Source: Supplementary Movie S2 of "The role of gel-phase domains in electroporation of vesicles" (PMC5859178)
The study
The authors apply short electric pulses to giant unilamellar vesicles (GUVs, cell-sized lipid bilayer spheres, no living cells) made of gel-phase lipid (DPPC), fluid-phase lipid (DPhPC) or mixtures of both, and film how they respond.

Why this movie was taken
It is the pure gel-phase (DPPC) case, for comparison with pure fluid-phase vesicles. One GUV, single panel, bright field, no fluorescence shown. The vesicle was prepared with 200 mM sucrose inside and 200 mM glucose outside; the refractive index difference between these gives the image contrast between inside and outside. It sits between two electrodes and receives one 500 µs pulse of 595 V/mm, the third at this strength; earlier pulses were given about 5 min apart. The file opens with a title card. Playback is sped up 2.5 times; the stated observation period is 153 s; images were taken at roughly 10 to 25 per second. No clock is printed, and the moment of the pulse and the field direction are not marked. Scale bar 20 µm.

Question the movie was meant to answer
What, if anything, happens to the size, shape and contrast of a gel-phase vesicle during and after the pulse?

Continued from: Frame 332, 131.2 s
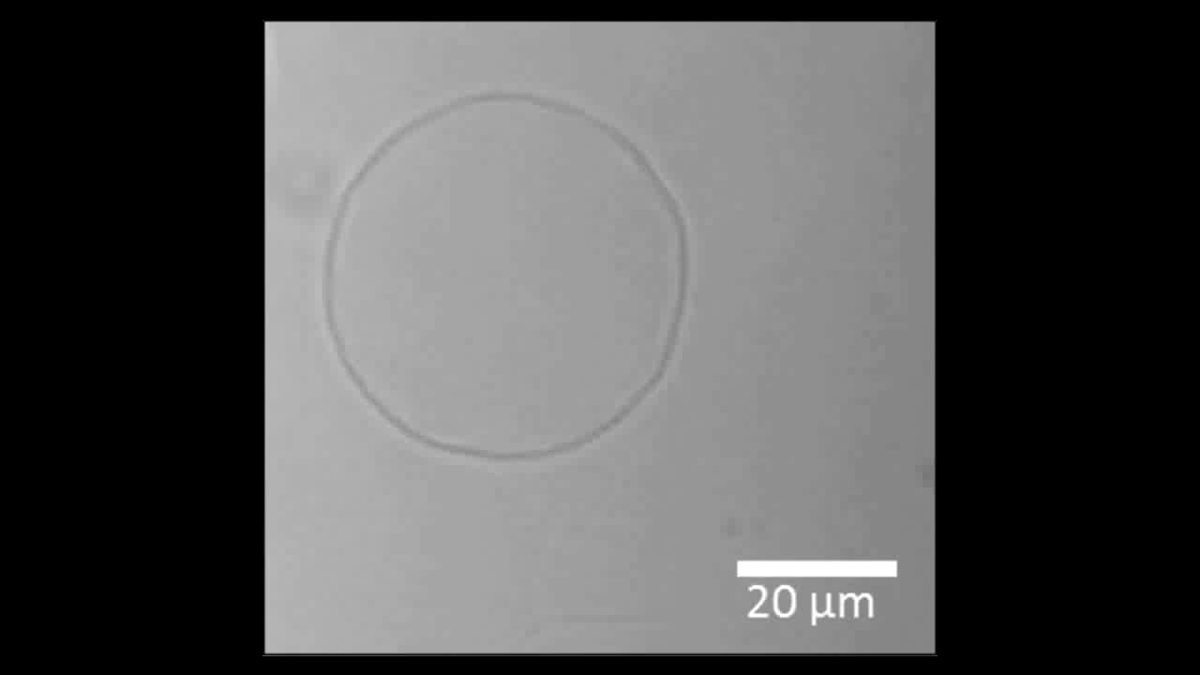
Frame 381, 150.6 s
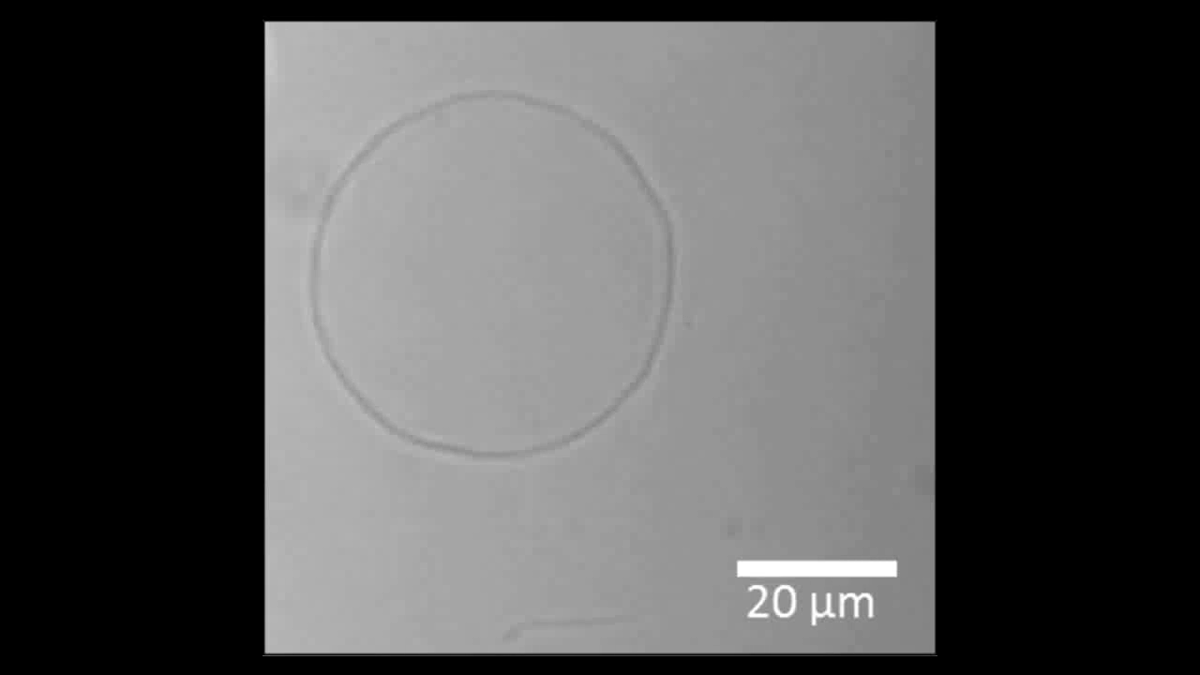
The DPPC shell stays closed and keeps its shape, with no late collapse. Its diameter holds at about 45 µm, so it shows no continuing membrane loss. Its straight segments and blunt corners keep the same arrangement, as expected if gel-phase lipid cannot flow to smooth them.

The dark outline remains continuous and changes too little to show further leakage. This fits a sugar difference already largely lost, or one now escaping very slowly; focus and the membrane's own contrast prevent a firm choice.

The vesicle drifts about 1.6 µm past fixed debris, while a thread below it moves the same way by roughly 3 µm and comes into focus. Their shared direction strengthens the case for gentle flow rather than a lasting electrical effect. The thread could be lipid, but no link to the vesicle is visible, so it is not evidence of expelled membrane. A faint speck is again visible just inside the upper edge, and its nature remains unclear.

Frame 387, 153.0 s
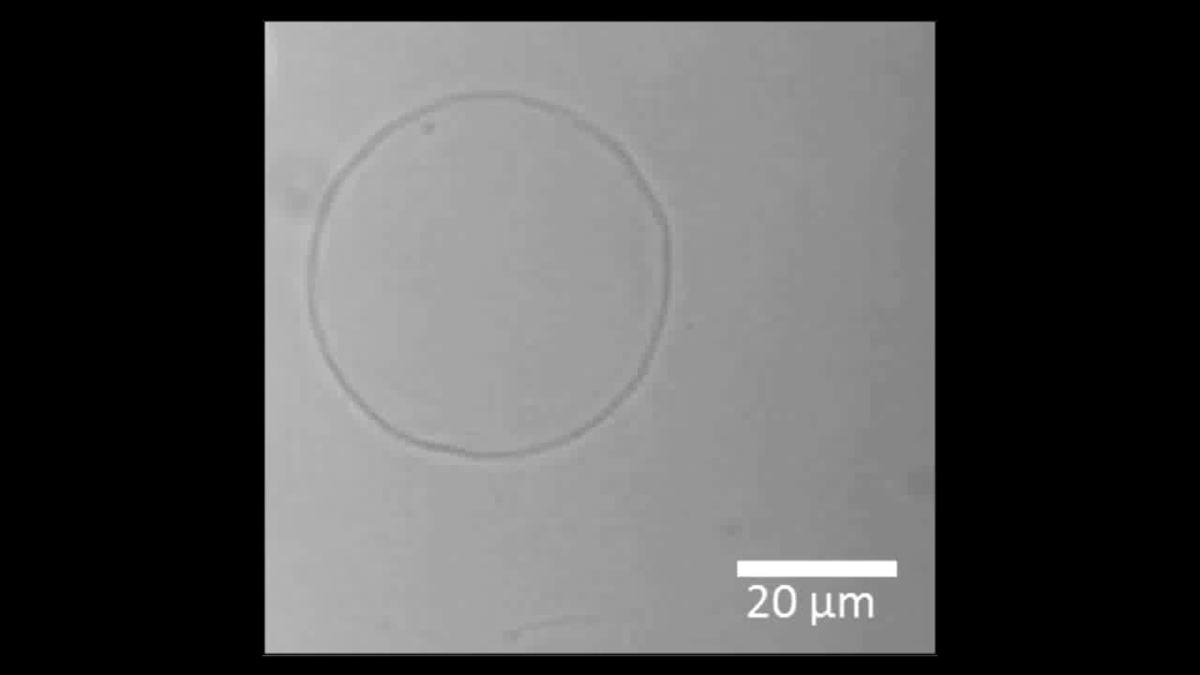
The DPPC shell shows no visible change at the end of the recording. It keeps its diameter of about 45 µm, its blunt corners and a continuous dark outline, so gel-phase lipid is still holding its shape without ongoing loss of membrane. The rim shows no further measurable fading, which leaves the amount of trapped sucrose unresolved.

The speck near the upper edge sharpens and shifts about 2 µm, while the shell moves only about 0.3 µm. This independent motion supports a free particle, inside or passing above or below the vesicle, over a fold or pore fixed in the membrane. The thread fades as it leaves focus.

Overall, the pulse coincided with a brief kinking and displacement, yet the stiff shell neither collapsed nor visibly shed membrane, and on the same dark line its diameter is what it was before the pulse. Its later loss of contrast suggests lasting small defects that gel lipid could not flow to seal. Fixed debris stayed sharp throughout, so the main remaining rival is a change in the vesicle's own height.

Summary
The system is a closed bilayer of gel-phase DPPC separating sucrose inside from glucose outside. Its packed lipids resist bending and scarcely flow, so damage should relax slowly. Charging should stress it most at the electrode-facing poles.

Until 28.9 s the vesicle stayed nearly round, with a strong, steady bright-and-dark rim. By 29.3 s, probably just after the pulse, it had moved about 8 µm toward the negative electrode, its positive-side flank was kinked and its rim had faded and reversed its bright-dark order. Sugar mixing cannot reverse that order, so the vesicle had mainly shifted or tilted in depth. The outline was whole again by about 33 s, but the rim returned to only about two-thirds of its former strength, near 38 s. It then weakened steadily to 101.9 s, as expected if sugars exchanged through small, unhealed defects. After a cut of about a minute, in which the shell moved about 17 µm back toward the positive electrode, the bright fringe had halved again (111.8 s), and the rim changed little to 153.0 s. The shell never collapsed.

Measured on the same dark line, its diameter was about 45.4 µm before the pulse and 45.4 µm at the end; the "48 µm" of many notes is the bright outer rim. Label times end exactly at the stated 153 s observation period, so label intervals are probably close to real seconds rather than needing multiplication by 2.5.

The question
The movie answers this largely. Size is clearest: comparing 28.9, 101.9 and 153.0 s, the diameter changes by less than about 0.5%, so no membrane loss is seen. The companion fluid-phase movie makes a useful contrast, since that vesicle shrinks by about 15% in diameter before its own cut. Shape changes briefly at 29.3 s, with no sustained elongation; the vesicle remains closed, though blunt corners are clearer at 153.0 s than at 28.9 s. Contrast falls and does not recover: by 153.0 s the bright fringe keeps about a tenth of its pre-pulse strength and the dark line about two-fifths. Fixed debris stays sharp, so microscope focus does not explain the fall. Slow leakage through lasting small defects is the likeliest explanation, but no pore is visible, and a change in the vesicle's height could contribute. One vesicle, already pulsed twice, cannot establish the general gel-phase response.

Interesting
First, kinking at 29.3 s appears on the flank facing the positive electrode, but over the next few seconds the faint, broken stretch lies toward the negative electrode. It could mark cracking or buckling, or simply a tilting, defocused view. In the companion movie of a DPPC vesicle at 744 V/mm, the authors label a crack on the positive side and folds, so real damage is plausible. Confidence is low. High-speed imaging with a membrane dye, repeated with reversed polarity, would test whether the side follows the field.

Second, straight segments and blunt corners are clearer after the cut, when departures from a circle rise from about 0.1 to 0.17 µm, and they travel with the shell. They could be gel plates meeting at grain boundaries, perhaps weakened by the pulse, but the shell has probably turned, which could bring older facets into view. Confidence is moderate that facets exist, low that the pulse made them. Confocal imaging before and after pulsing, then warming above 41 °C, would test this.

Third, contrast falls over a long period without shrinkage, suggesting balanced sugar exchange through persistent small pores whose radii may total about a micrometre. Neutral fluid vesicles reseal fully after a pulse in other work (PMC8188222). Confidence is moderate. Fluorescent tracers of several sizes and an unpulsed control would measure leakage and pore size; warming should reseal the pores if gel stiffness keeps them open.

